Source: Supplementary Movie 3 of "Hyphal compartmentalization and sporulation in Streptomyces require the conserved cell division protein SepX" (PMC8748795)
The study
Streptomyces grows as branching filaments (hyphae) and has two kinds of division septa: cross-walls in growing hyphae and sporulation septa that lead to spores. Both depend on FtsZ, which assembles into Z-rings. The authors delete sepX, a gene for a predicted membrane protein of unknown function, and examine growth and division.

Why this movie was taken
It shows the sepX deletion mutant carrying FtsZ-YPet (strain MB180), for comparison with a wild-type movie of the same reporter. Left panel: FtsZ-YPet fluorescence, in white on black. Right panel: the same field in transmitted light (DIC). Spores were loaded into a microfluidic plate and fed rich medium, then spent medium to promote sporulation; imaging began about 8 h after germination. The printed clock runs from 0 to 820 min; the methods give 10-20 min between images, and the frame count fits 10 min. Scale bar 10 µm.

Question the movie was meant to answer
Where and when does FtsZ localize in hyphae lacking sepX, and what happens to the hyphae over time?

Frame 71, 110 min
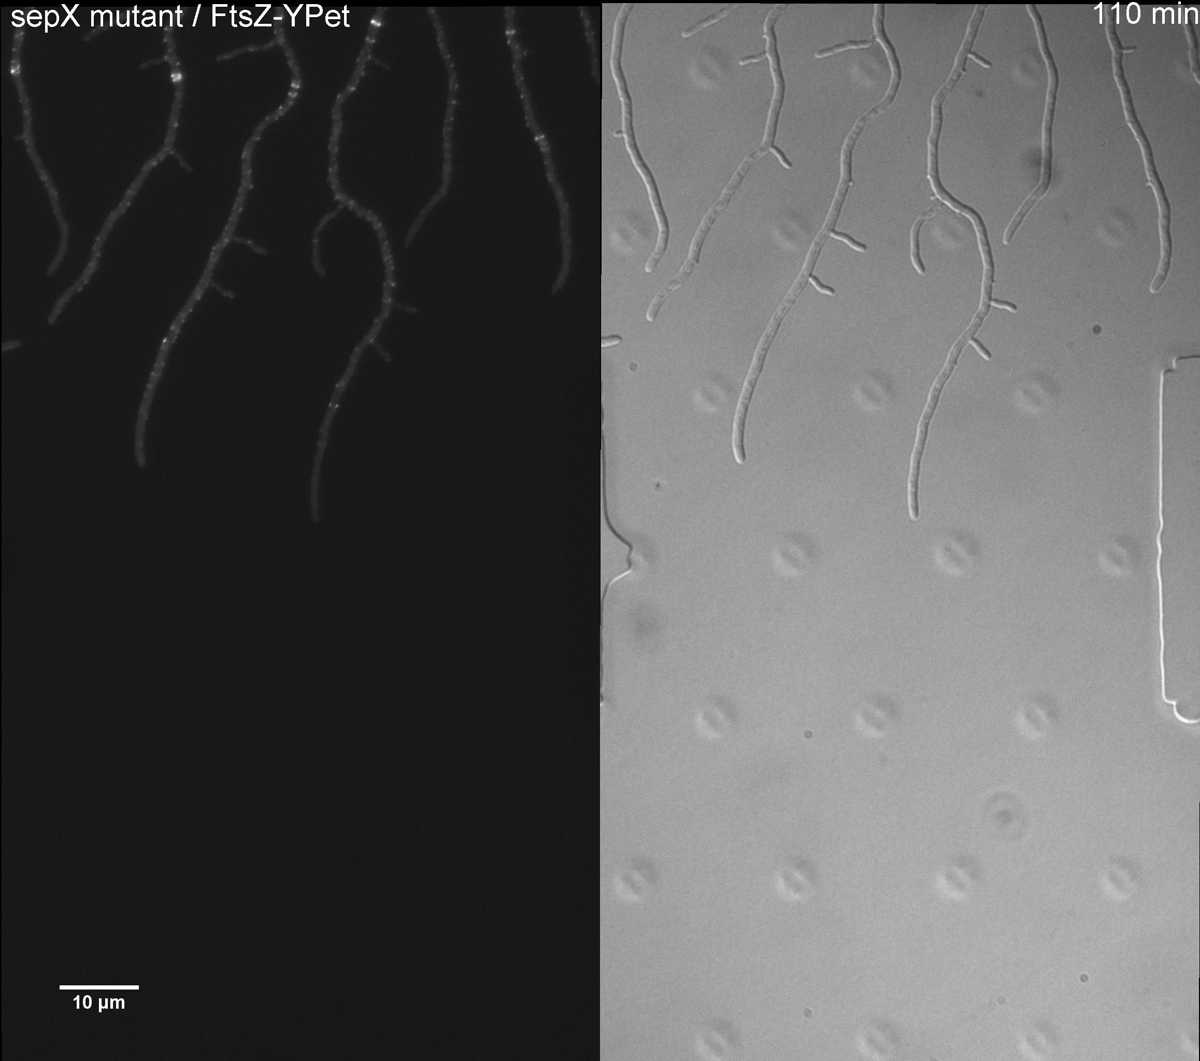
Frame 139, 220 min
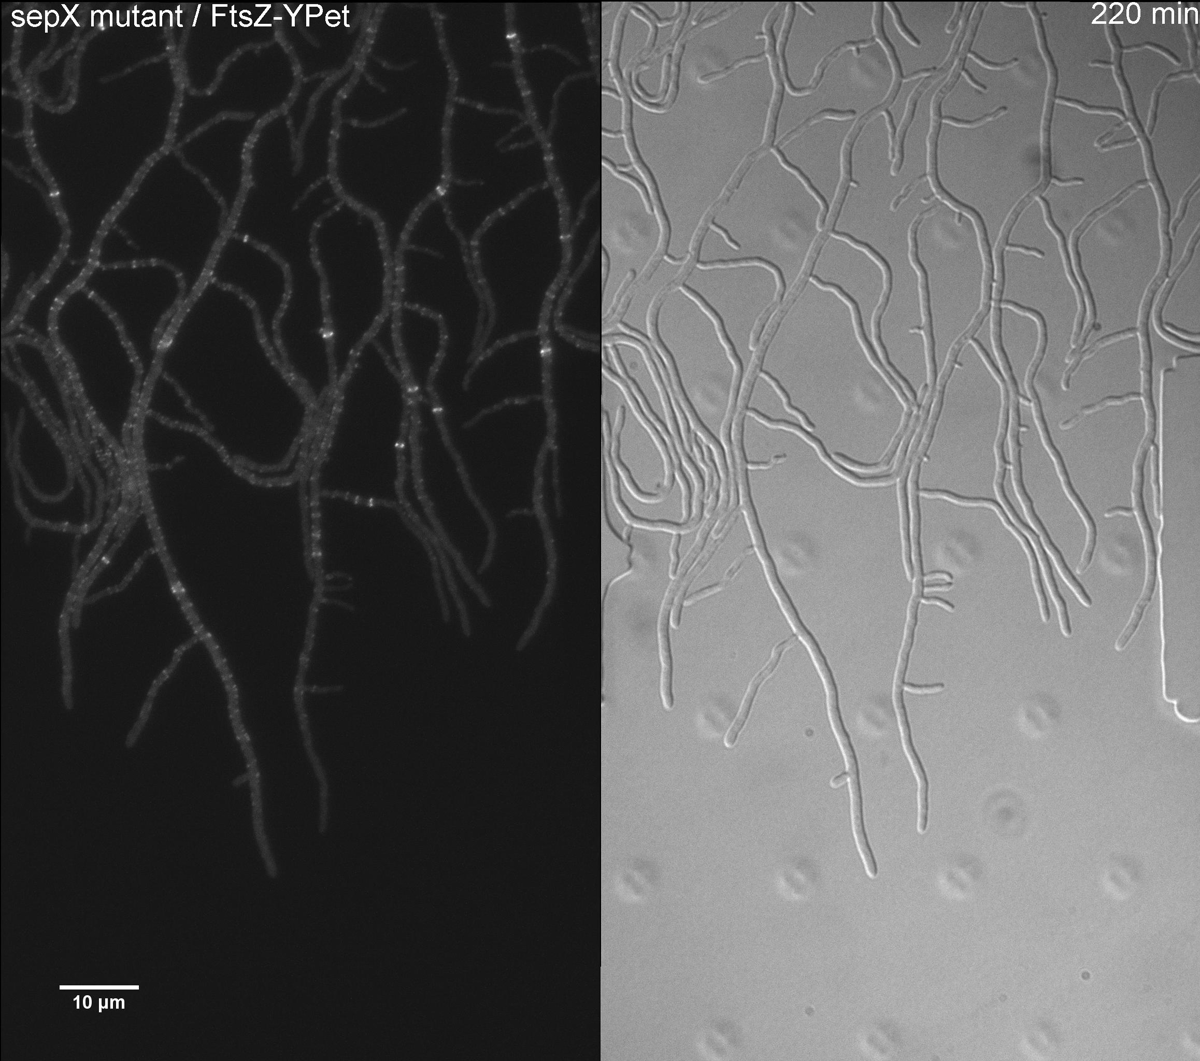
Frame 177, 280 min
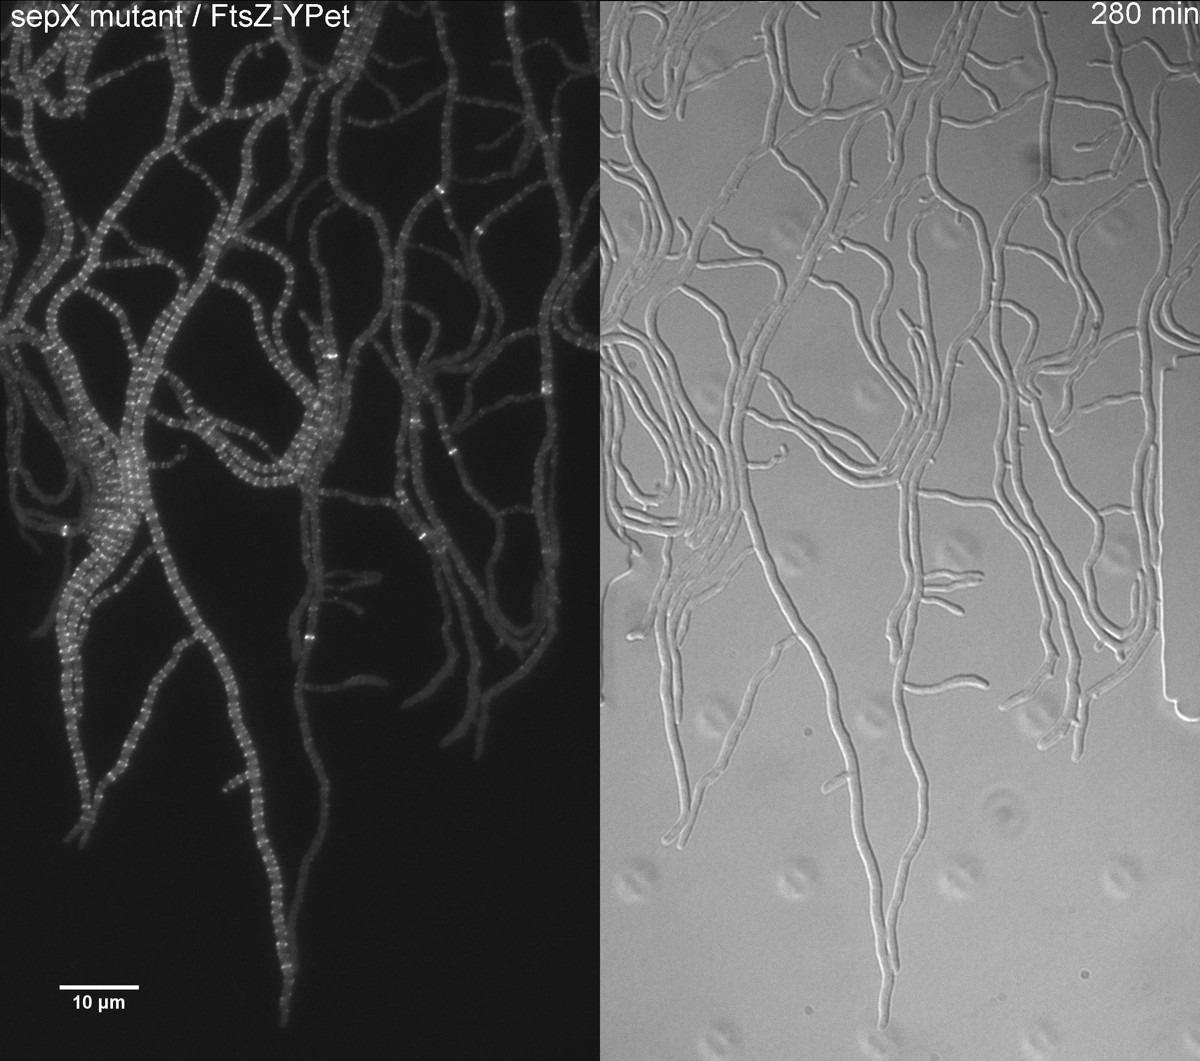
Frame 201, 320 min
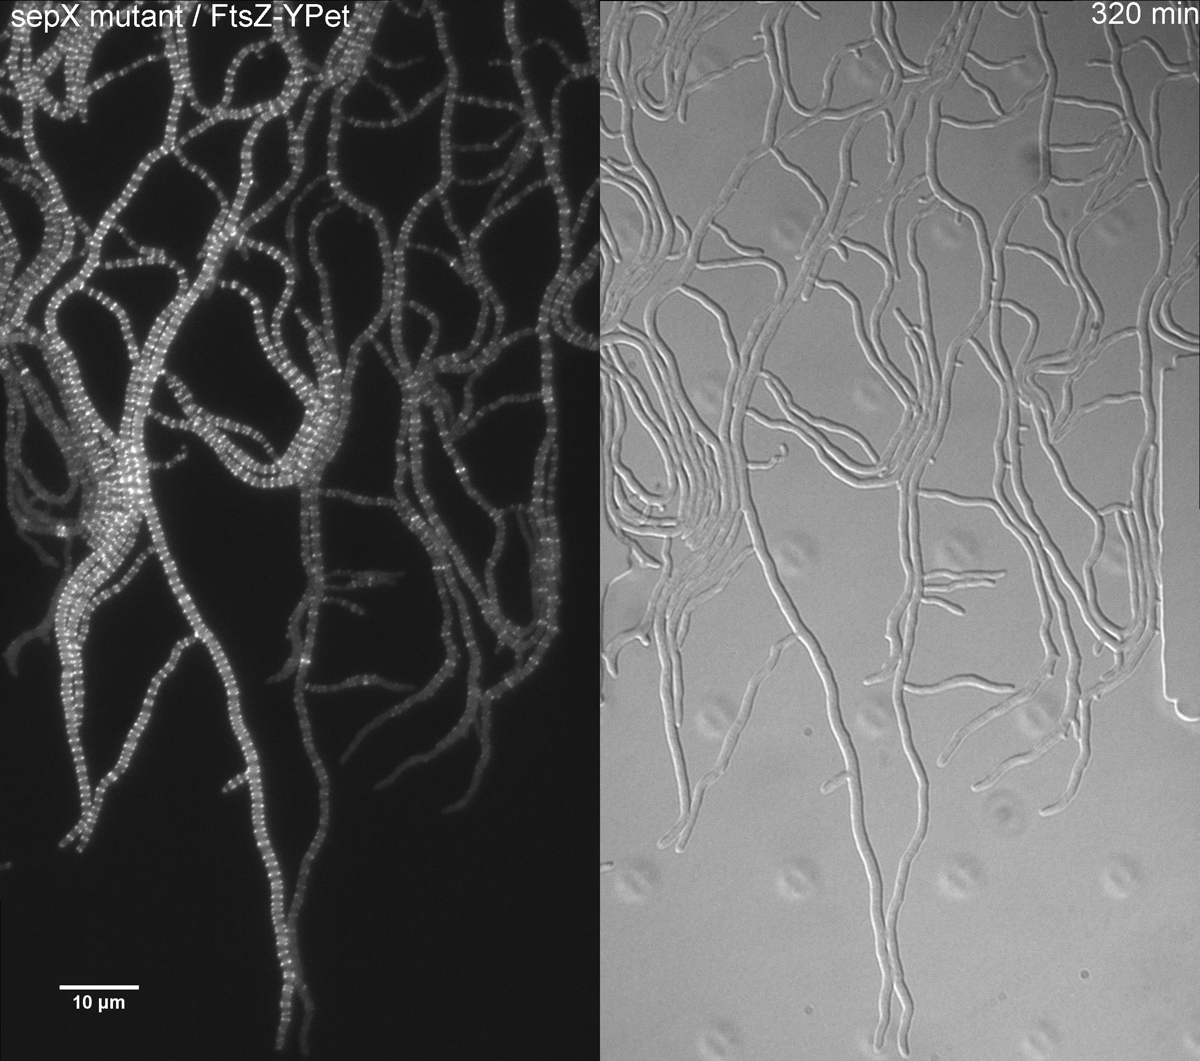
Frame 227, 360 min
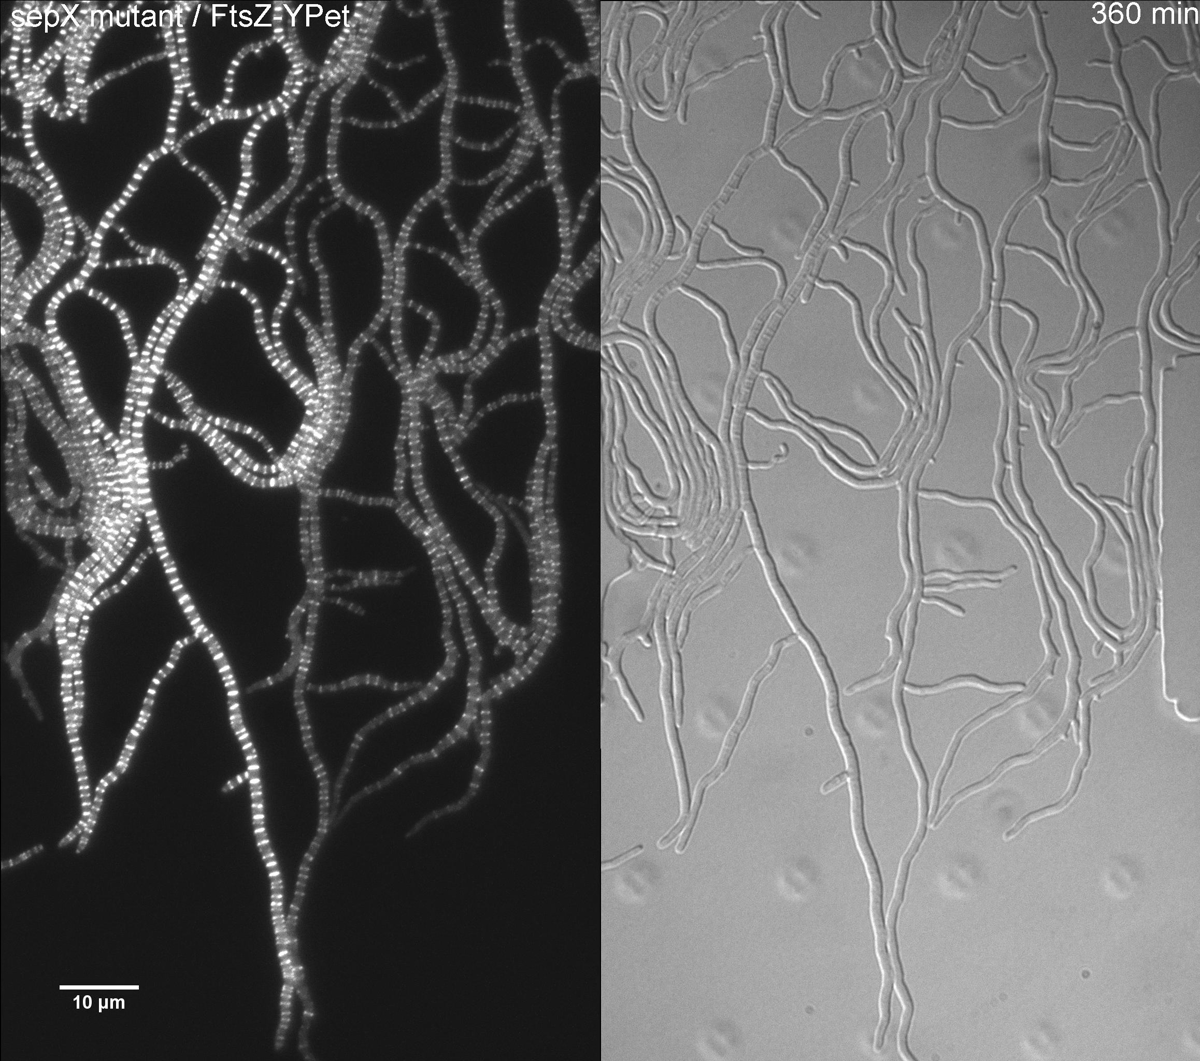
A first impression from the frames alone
Whole vegetative Z-rings travel tipward for 100 min or more, slower than the tip they follow. Seen: a single bright band, often resolved as two dots at the hyphal edges as a ring in side view would be, moves along the central trunk past fixed branch bases. From about 140 to 220 min it covers roughly 19 µm, and it slows strongly by 280-320 min as growth wanes. Around 140-160 min it moves at well under half the speed of its own tip, so its distance to the tip grows. Inference: a hypha that extends at its tip but makes cytoplasm along its length needs net tipward flow of cytoplasm. With few cross-walls to block that flow, an unanchored ring could act as a tracer of it, and its speed should rise toward the tip. Treadmilling is the main alternative; bleaching would separate the two. This goes beyond a simple loss of rings: the ring forms and persists but has no grip on the wall.

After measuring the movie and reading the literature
Division rings drift toward growing tips without SepX
In one movie of bacterial filaments lacking SepX, bright rings of the division protein FtsZ in all five filaments measured slid toward the growing tip, past fixed side branches and more slowly than the tip itself, whereas wild-type rings stayed in place; what moves them is untested.

What moves the rings is not settled by these files: no bleaching, inert tracer or DNA label exists, and the one substitute, following faint texture and DIC granules, gave nothing usable. What follows separates what is seen from that open question.

Streptomyces hyphae lengthen at their tips, while older wall stays where it was laid. A Z-ring on its way to becoming a cross-wall should stay beside the same wall. In wild type it does: in four hyphae of Movie 2, 176 of 188 image-to-image links of bright bands show no movement, with 5 tipward and 7 baseward (kymographs). A cruder check on Movie 1 agrees.

Without SepX, bright bands travel past branch bases that do not move in DIC. With an unbiased search in both directions, 5 of 5 trunks show tipward movement: 49 of 51 links, none baseward, two still. Long tracks run 18 to 38 um. In the two trunks where band and tip could be measured together, the band is slower: 0.15 against 0.38 um/min and 0.38 against 0.54. In the two trunks followed late enough, bands slow and stop as the sporulation ladder sets. Drift is about 0.25 um.

Limits belong beside this. Two bands in one trunk stay almost still. The central band is not demonstrably one intact ring: at a branch mouth it breaks up, part entering the branch, and a single bright band reappears later (one case). In the double mutant of Movie 4 most movement is tipward but one band moves toward the base.

My best explanation, at about 55%, is carriage. If cytoplasm is made along the hypha but room is added only at the tip, contents must shift tipward, and a ring that is not anchored goes too. Common direction, lag behind the tip and late arrest fit. A rough balance in two trunks also fits (0.0073 and 0.0077 per min), ignoring branches (inference). Against it: speed is not shown to rise toward the tip, and the baseward band suggests some movement of the ring's own. Treadmilling with a directional bias, or riding on nucleoids, remain open. Loss of an anchor and loss of cross-walls cannot be separated here.

The source paper states in one clause that ring-like structures 'continued to migrate in growing hyphae'. Its Figs 4 and 6 and Supplementary Fig. 4 plot sporulating hyphae only. The nearest outside result is chromosomes following the tip in S. coelicolor, called nucleoid flow. What is left as new is the direction, the lag behind the tip, the arrest and the flow hypothesis, from one movie.

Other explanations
R1. Self-propelled movement: treadmilling or net addition at the tipward face, biased by some gradient (about 28%). For: FtsZ treadmills in other bacteria (established; PMC8079713, abstract only); bands split, re-coalesce and brighten; one baseward move in Movie 4. Against: treadmilling alone gives no common direction, yet 49 of 51 links are tipward and 0 baseward. Untested: bleaching.
R2. Riding on nucleoids or another structure that itself moves tipward (about 12%). For: S. coelicolor chromosomes follow the tip, more loosely further back. Against: no DNA label here. Differs from flow only in the carrier.
R3. Serial disassembly and re-formation ahead (under 5% for most of the path). Against: smooth tracks at 10 min. Possible at 200-240 min in the central trunk.
R4. Drift, sliding hypha, stretching wall, or file artefact (under 2%). Against: fixed branch bases and pillar, drift 0.25 um, different speeds at the same time.
R5. Loss of cross-walls (unblocked flow) rather than loss of an anchor. Cannot be separated in this strain, which lacks both; not a rival for the movement itself.

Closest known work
Nearest: PMC8748795 (source, opened): vegetative FtsZ ring-like structures keep migrating without SepX. Left as new: the direction count, speed relative to the tip, late arrest, behaviour at a branch, and the flow hypothesis.
PMC5157956 (opened, passages): S. coelicolor vegetative chromosomes follow the extending tip, correlation falling with distance; authors write of 'nucleoid flow' and cite partly passive movement by cytoplasmic flow in fungi. Same: internal contents follow and lag the tip. Differs: DNA, ParA anchoring, no Z-rings.
PMC7968930 (opened, passages): SepH regulates FtsZ assembly and cross-walls; passages read do not describe travelling vegetative rings.
PMC8079713 (abstract only): treadmilling and Z-ring condensation in B. subtilis. PMC6386697 (abstract only): pneumococcal nascent FtsZ rings move out from mature septa; different geometry.

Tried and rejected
Faint FtsZ texture and DIC granules as internal flow tracer: null at the band displacement, no positive control for moving texture, inconclusive. Individual texture peaks in a check (for example 3.80 um in B, but -3.54 um in C and -2.41 um later in B) are weak and contradictory and are not used. Speed against distance from tip: untestable cleanly because branches lie between bands; what there is does not support a rise. Tip positions for the central trunk in a check are wrong (path runs into other hyphae), replaced by; central band maxima before 130 min in a check are transient spots, not used. Tips of A and B run off their paths after about 110-120 min, so no balance for them. First tracker was biased tipward, replaced for direction by a check. A check failed (memory), redone in a check. Literature searches for earlier tipward Z-ring transport: none beyond the source.

